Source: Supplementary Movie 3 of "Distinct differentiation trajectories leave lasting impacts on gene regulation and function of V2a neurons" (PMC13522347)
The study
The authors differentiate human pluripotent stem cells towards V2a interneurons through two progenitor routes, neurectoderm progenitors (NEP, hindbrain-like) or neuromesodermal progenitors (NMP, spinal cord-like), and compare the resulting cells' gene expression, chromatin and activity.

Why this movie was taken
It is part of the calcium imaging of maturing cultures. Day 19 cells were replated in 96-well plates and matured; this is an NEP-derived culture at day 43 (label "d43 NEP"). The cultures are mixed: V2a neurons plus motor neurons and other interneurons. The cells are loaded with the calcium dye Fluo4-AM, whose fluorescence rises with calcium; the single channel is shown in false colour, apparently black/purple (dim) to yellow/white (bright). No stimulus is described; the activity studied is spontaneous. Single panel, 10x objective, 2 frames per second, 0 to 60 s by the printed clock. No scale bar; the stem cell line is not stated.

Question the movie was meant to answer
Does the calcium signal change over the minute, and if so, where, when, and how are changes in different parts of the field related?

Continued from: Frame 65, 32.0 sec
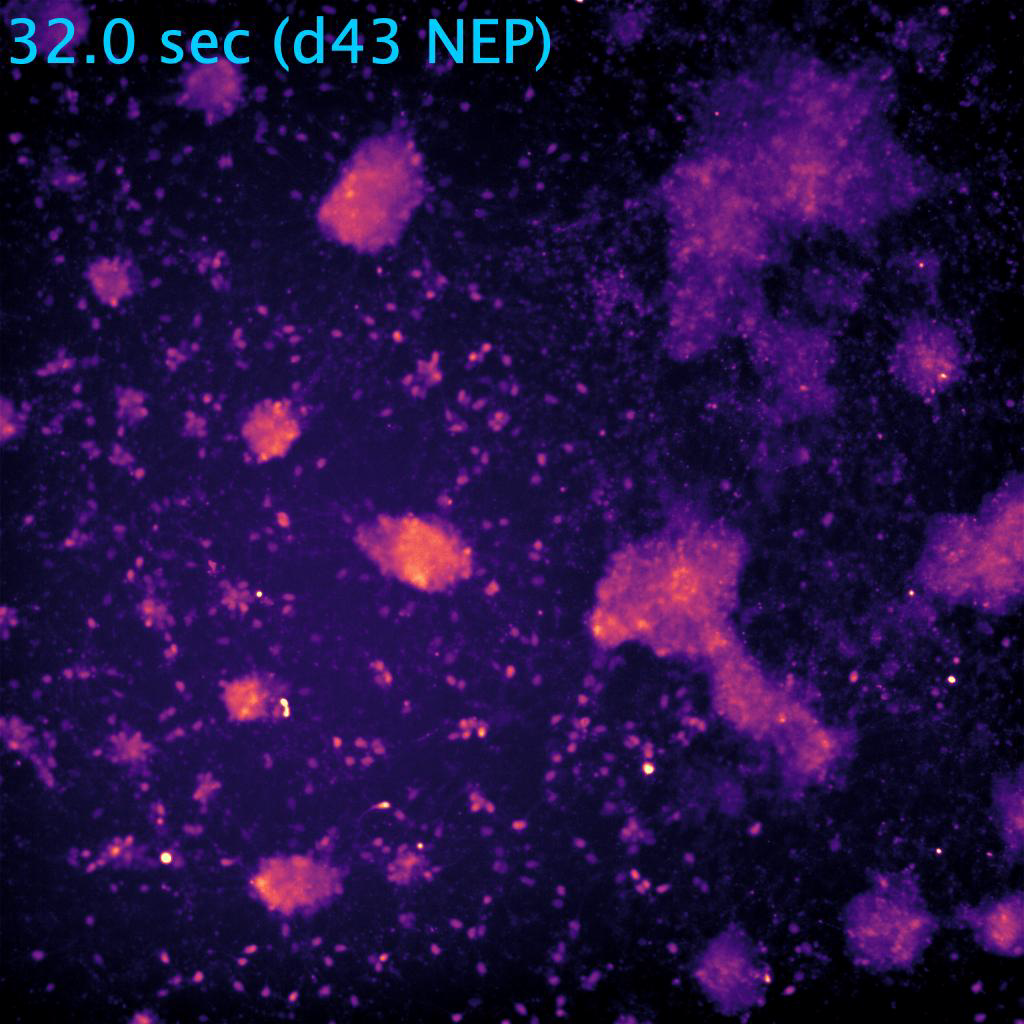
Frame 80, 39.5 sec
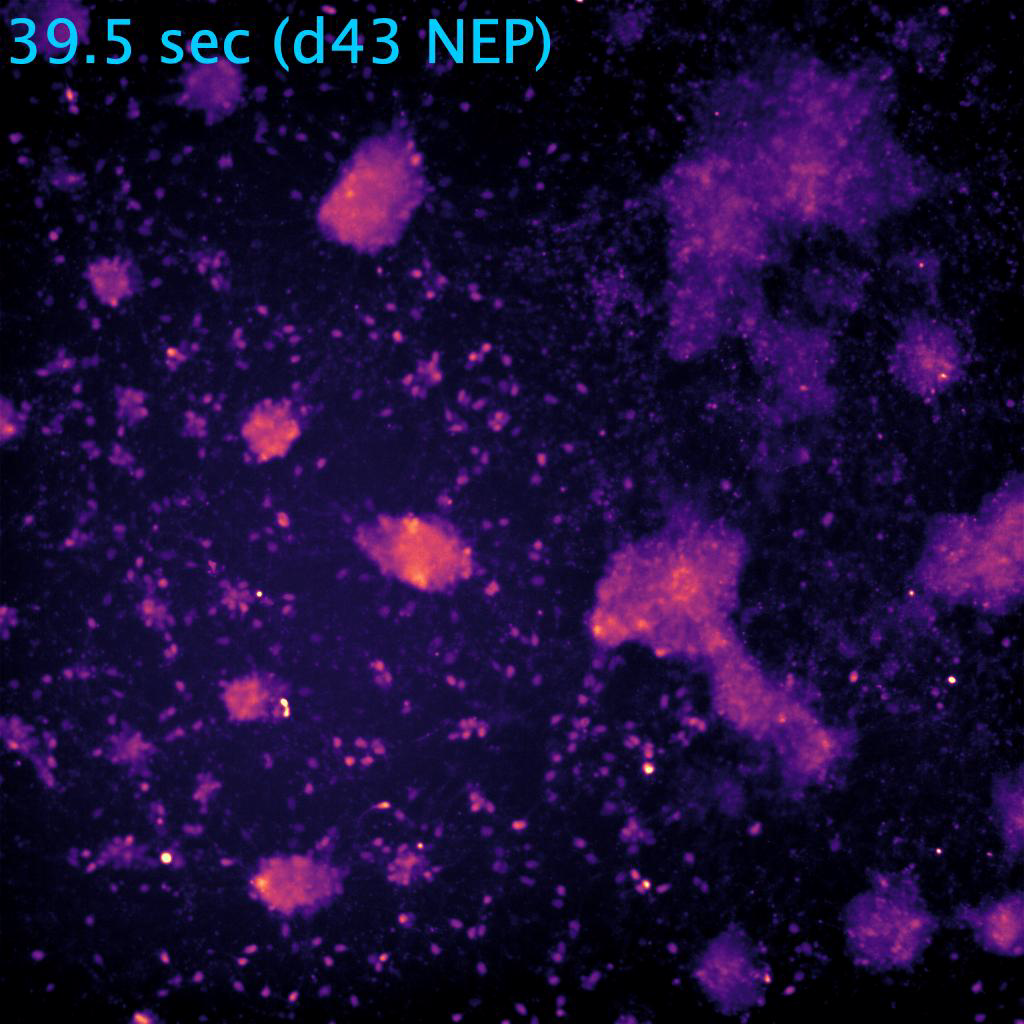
Active cells keep taking turns, and the sites that fire repeatedly are falling out of step. In the cluster beside the debris, a spot rises from 32.5 s, peaks near 33.5 s and has largely faded by 36 s, just as a cell on the oval cluster's margin begins to rise; that cell peaks near 37 s and is near baseline by 39.5 s. This offset weakens the coupling I inferred from their earlier overlaps, so separate pacemaker-like rhythms are now more likely. Some overlap remains: near 38 s the fused mass's lower edge flares, a cell in the group beside the lower cluster brightens, and the large rounded cluster above the oval one rises a little.

The neuron with the curved process declines smoothly and is still well above its earlier level after about 14 s, so entry or release probably persists, or clearance is slow. By 39.5 s a soma far below the fused mass has become very bright from 38.5 s, an isolated soma toward the field's edge has held raised calcium since about 36 s, and the oval cluster's upper edge and a distant small group light up modestly. The dimming of clusters and background alike fits bleaching, with no network-wide event.

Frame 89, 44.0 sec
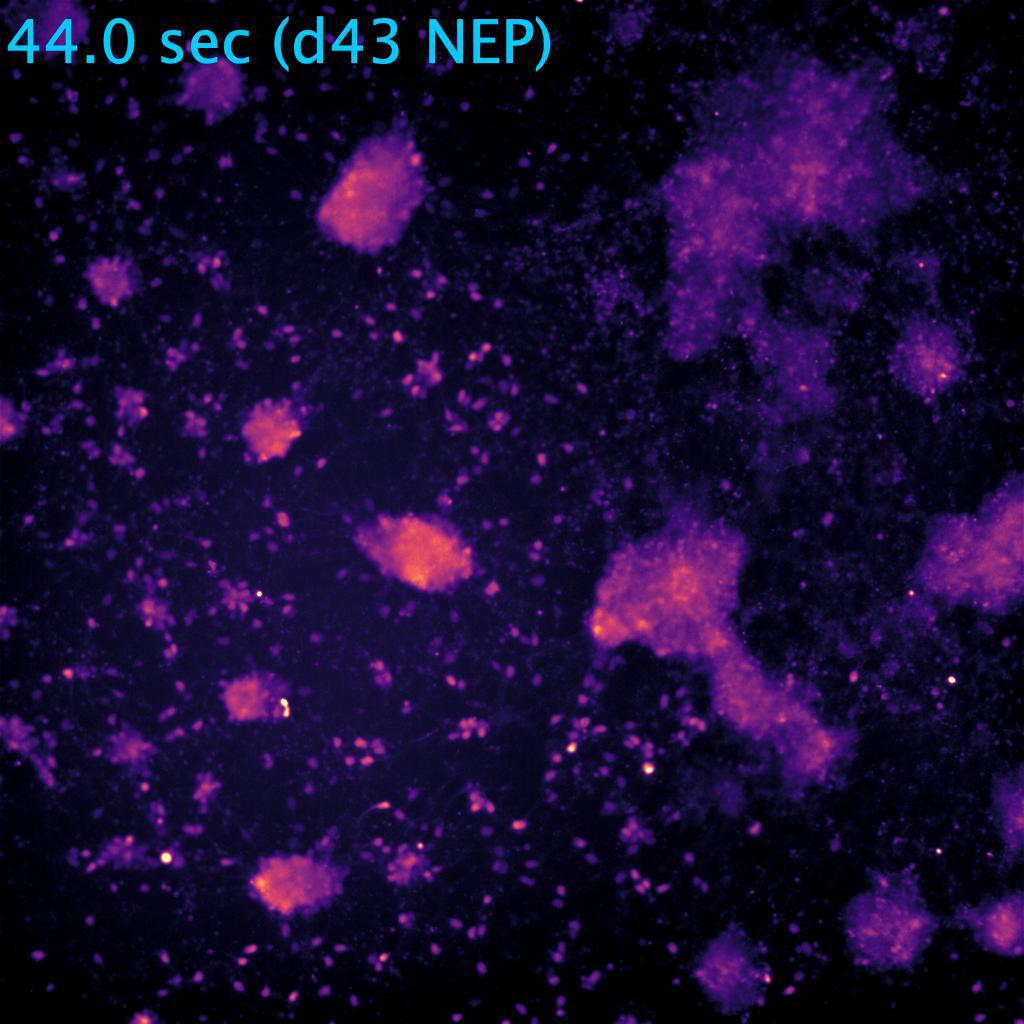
Two plateau-forming neurons change here: one restarts, and the other shows that it can clear calcium quickly. Below the fused mass, the soma that held plateaus from 12 to 15 s and 25 to 30 s rises again from 41 s, is very bright by 42 s and stays so at 44 s. These onsets, about 13 and 16 s apart, suggest one cell that repeatedly enters a sustained burst of about 5 s. In other developing spinal interneurons, a persistent sodium current can support bursts lasting from one to over twenty seconds [PMC3525839]; whether that applies here is a guess. A separate soma farther below the mass, bright from 38.5 to 41 s, is dimmer by 42 s; one such exchange cannot show inhibition.

The neuron with the curved process drops sharply between 40 and 41.5 s, losing over a third of its signal above background, then climbs most of the way back by 44 s. So its pumps still work, and its long elevation is probably sustained by continuing or repeated calcium entry or release, rather than by failed clearance.

The events on the oval cluster's upper edge and in the distant small group have subsided by 44 s. The clusters do not rise abruptly together.

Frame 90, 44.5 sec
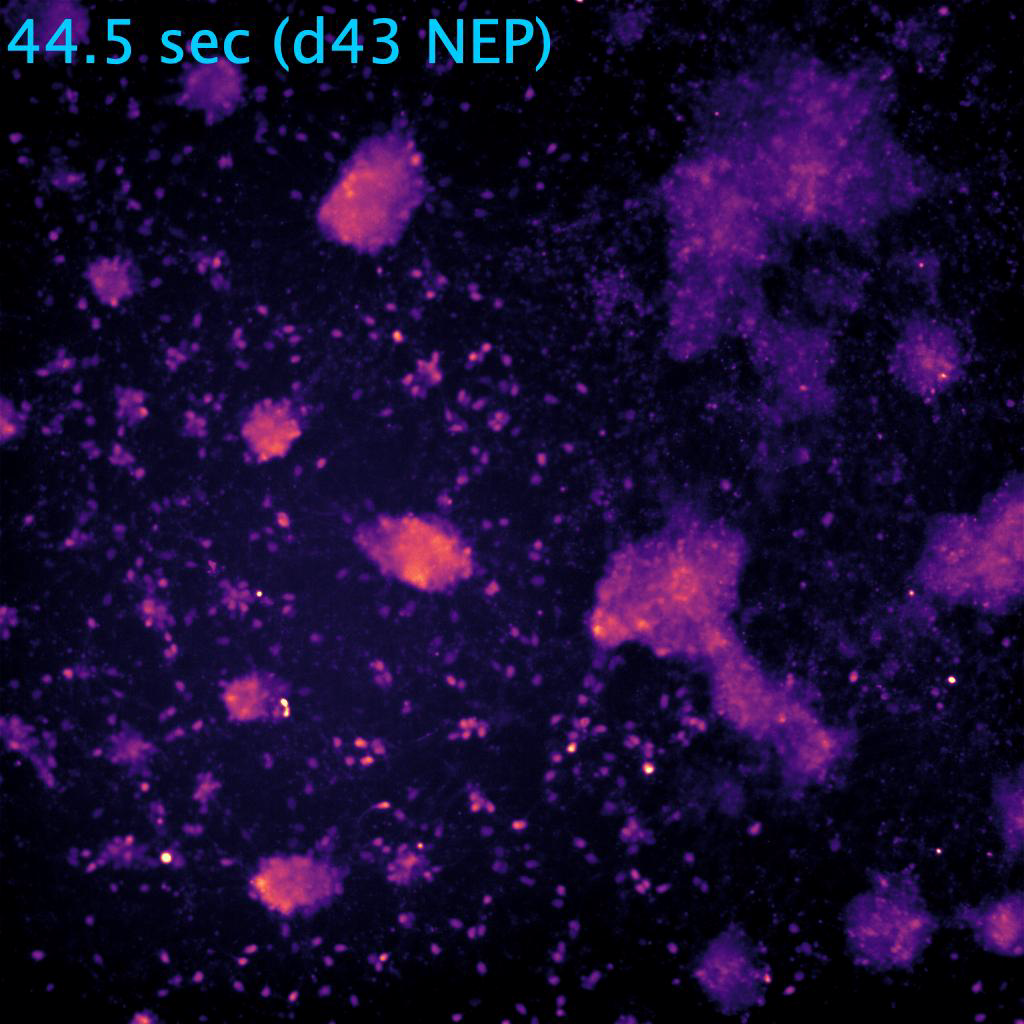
Several separated cells step up their calcium in this half second. A soma among the scattered cells above the oval cluster, already somewhat raised at 44.0 s, becomes clearly brighter by 44.5 s. It is the same cell that switched on at 30 s and fired again near 37.5 s, so it is a repeatedly active site with a gap of about 7 s. A rise this quick fits voltage-gated calcium entry as firing begins or intensifies, although release from internal stores could add to it. Cells in the cluster beside the debris and in the loose group above the lower cluster brighten too, so this is not one cell acting entirely alone, though most cells stay level.

At the same time, an isolated soma on the far side of the debris cluster dims, as does a cell in the rounded cluster above the oval one, so some events end as others grow. The soma below the fused mass holds its plateau, and the neuron with the curved process, having recovered from its dip at 41.5 s, is still rising slightly. No cluster rises abruptly.

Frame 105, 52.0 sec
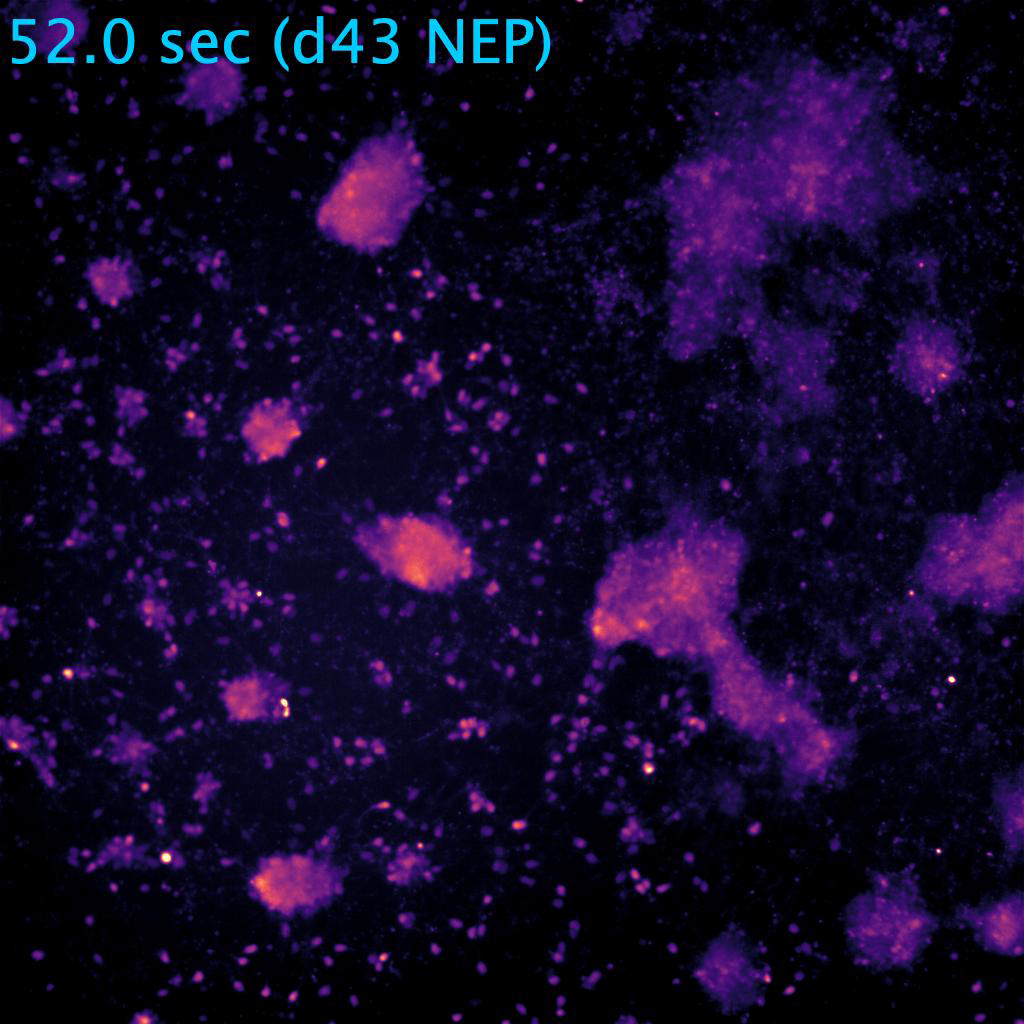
Several clusters rise together again near 45.5 s, and recurrent sites fire with them. The large rounded cluster, the cluster beside the debris and the smaller ones around them gain about 4 to 10% and fall back by 48 s; the fused mass gains about 3%. In the debris-side cluster the same spot as before is bright at 46 s and gone by 48 s. Its peaks near 4, 15, 25, 33.5 and 46 s lie 9 to 12 s apart, which fits slow pacemaker currents that build up, drive a burst and then reset, although rhythmic input could do the same. The fused mass's lower edge flares at 45.5 s, and cells in both small groups flanking the lower cluster at 46.5 to 47 s. Weak coupling, or rhythms drifting back into step, could produce such overlap.

The soma below the fused mass clears its calcium by 48 s, ending a plateau of about 5 s, and an isolated soma near the rounded clusters starts a hold of several seconds at 47 s. The neuron with the curved process is still raised, declining slowly after its rebound.

By 51 to 52 s, several separated cells toward the field's edge beyond the debris cluster are bright, including an isolated soma. Most cells stay dim, so no network-wide event occurs.

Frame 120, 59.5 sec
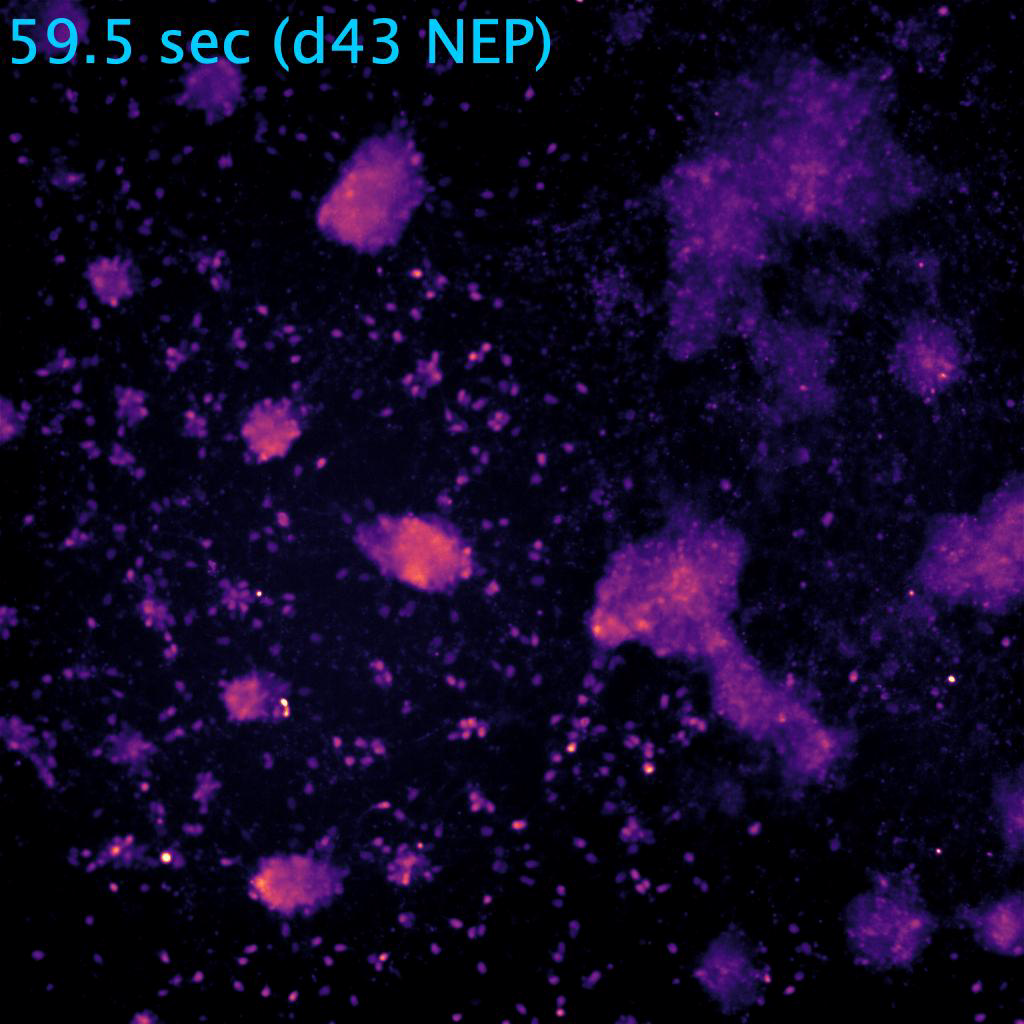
A site in the cluster beside the debris completes another calcium cycle here, supporting a rhythm of about 10 s. It brightens by 54.5 s, peaks near 56 s and is almost gone by 58 s. This fits a pacemaker-like cell, though rhythmic input remains possible. The fused mass's lower edge flares at 53 s and is dark by 54.5 s, about 7.5 s after its last event; most of its earlier events were similarly spaced. Two sites with different periods argue against a single shared clock.

The isolated soma near the field's edge clears its calcium within about 2 s, while the soma below the fused mass that has formed three plateaus switches on again by 58 s and stays raised. By 59.5 s, cells in both small groups flanking the lower cluster are brighter, as near 9 and 47 s; because each also fires without the other, three coincidences only hint at coupling. The neuron with the curved process dips briefly near 54 s and recovers partly, so its elevation after about 34 s is still being renewed rather than merely lingering.

Several clusters also rise modestly near 57 to 58 s. Over the minute, single cells mostly keep their own rhythms, loosely aligned at times, with no sharp network-wide event.

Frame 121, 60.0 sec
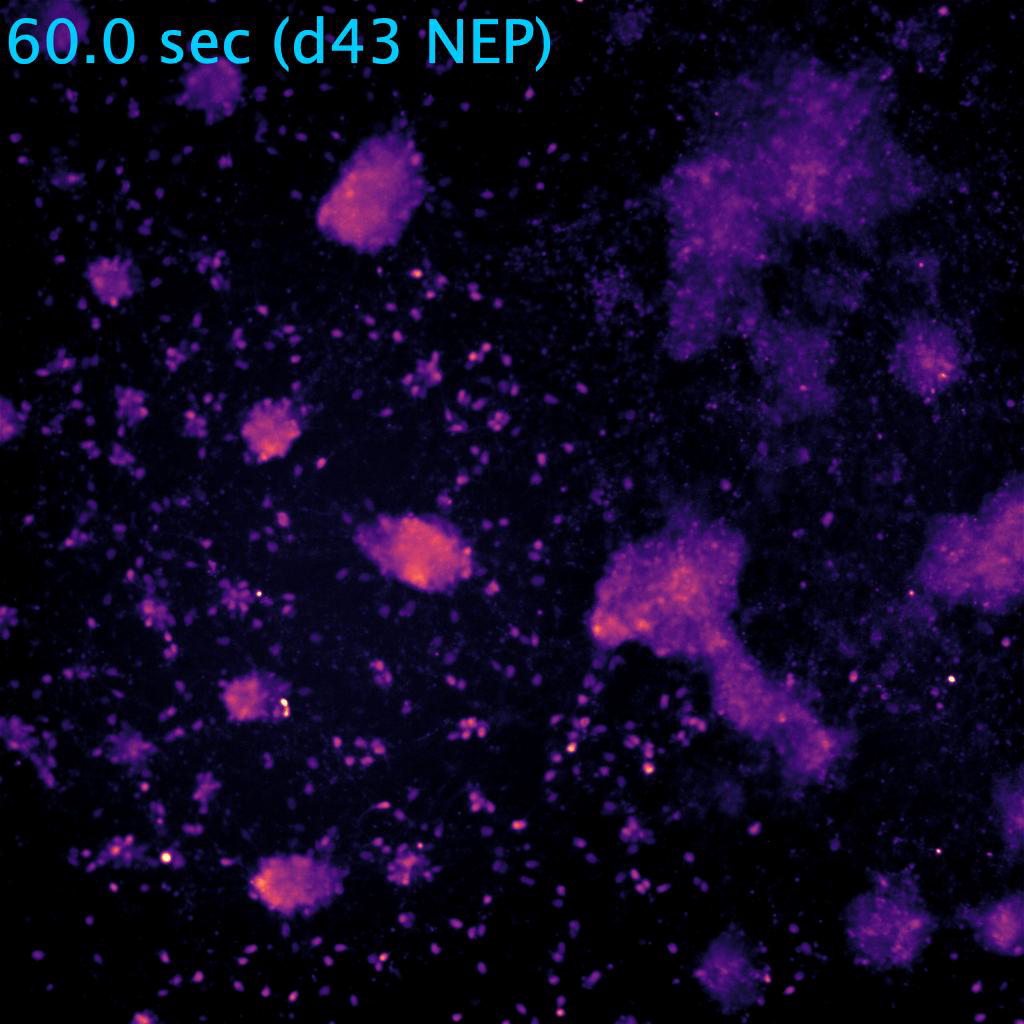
The cells in the two small groups flanking the lower cluster are starting to clear their calcium, while the rest of the culture barely changes. Both dim by a similar amount after peaking at 59 to 59.5 s, so pumps and exchangers are probably overtaking entry after brief bursts, much as when these groups flared near 9 and 47 s. Shared input could time both, but three coincidences, with other events in each group alone, cannot separate this from chance.

The shorter-lived plateau soma below the fused mass holds its calcium. The neuron with the curved process stays raised after about 35 s; because it has twice dipped and recovered, continuing entry or release is more likely than failed pumps, though the cause is not visible. The clusters show no abrupt change, and the minute ends with single cells turning on and off locally and no sharp network-wide event.

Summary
By day 43, this hindbrain-like mixed culture contains spontaneously active cells, many firing repeatedly every 7 to 11 s with their own timing, yet loosely aligned at times. Fluo-4 reports calcium, which in firing neurons enters through voltage-gated channels and is then cleared by pumps and exchangers; store release or glial transients could look similar. The clusters share slow rises: the oval, lower, debris-side and rounded clusters peak together near 5 s (8 to 13%), most again near 14.5 s, and less tightly near 45.5 s. The fused mass and the clusters beyond it barely join. Some cells hold plateaus: one soma below the fused mass switches on near 12, 25, 42 and 58 s. A neuron with a curved process rises by 25 s and is still raised at 60 s, with dips at 41.5 and 54 s. Clusters and cell-free background dim together, probably from bleaching.

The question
Mostly answered. Calcium changes clearly: the curved-process neuron is inconspicuous at 22.5 s, bright at 32.0 s and dimmer at 44.5 and 60.0 s, and a soma below the fused mass is much brighter at 32.0 s than at 0.0 s. Single-cell events are scattered over field and minute. Clusters are neither silent nor independent: their slow signals correlate more than time-shuffled ones, strongly in the first 18 s, not detectably from 18 to 36 s, and weakly later. No sharp network-wide event occurs. At most about 2% of somata are strongly active at once, whereas the same measure finds brief events recruiting most cells in the study's d43 NMP movie (five) and d23 NEP movie (two). One movie per condition cannot show that lineage or age causes this. Whether synapses, a common trigger at the start of recording, or similar pacemakers align the clusters is unresolved; half-second sampling and stacked cells limit the test.

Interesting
1. Clusters rise together at 5 and 14.5 s, then drift apart and partly realign. Weakly coupled pacemakers, or cells reset by the start of imaging, could do this. I am confident of the early alignment, unsure of its cause. Test: record longer, start the light at different delays, and block excitatory synapses. In rodent spinal cultures this block removed network bursts but left asynchronous firing, which riluzole, a blocker of persistent sodium current, abolished [PMC7198714].

2. Fixed sites keep different rhythms: one beside the debris near 4, 15, 25, 33.5, 46 and 56 s, one on the fused mass's edge usually every 7 to 9 s. Pacemaker neurons or rhythmic input could drive them. I am confident that each site recurs, less sure that each is one cell. Test: block synapses, then persistent sodium current.

3. Two cells below the fused mass and the curved-process neuron hold calcium for 5 to over 30 s. One soma repeats plateaus of about 5 s, and the curved neuron's dips and rebounds argue against simple clearance failure. Sustained bursting or store release are guesses. Test: patch-clamp during imaging, apply tetrodotoxin or deplete stores, then stain for V2a (CHX10), motor neuron and glial markers.

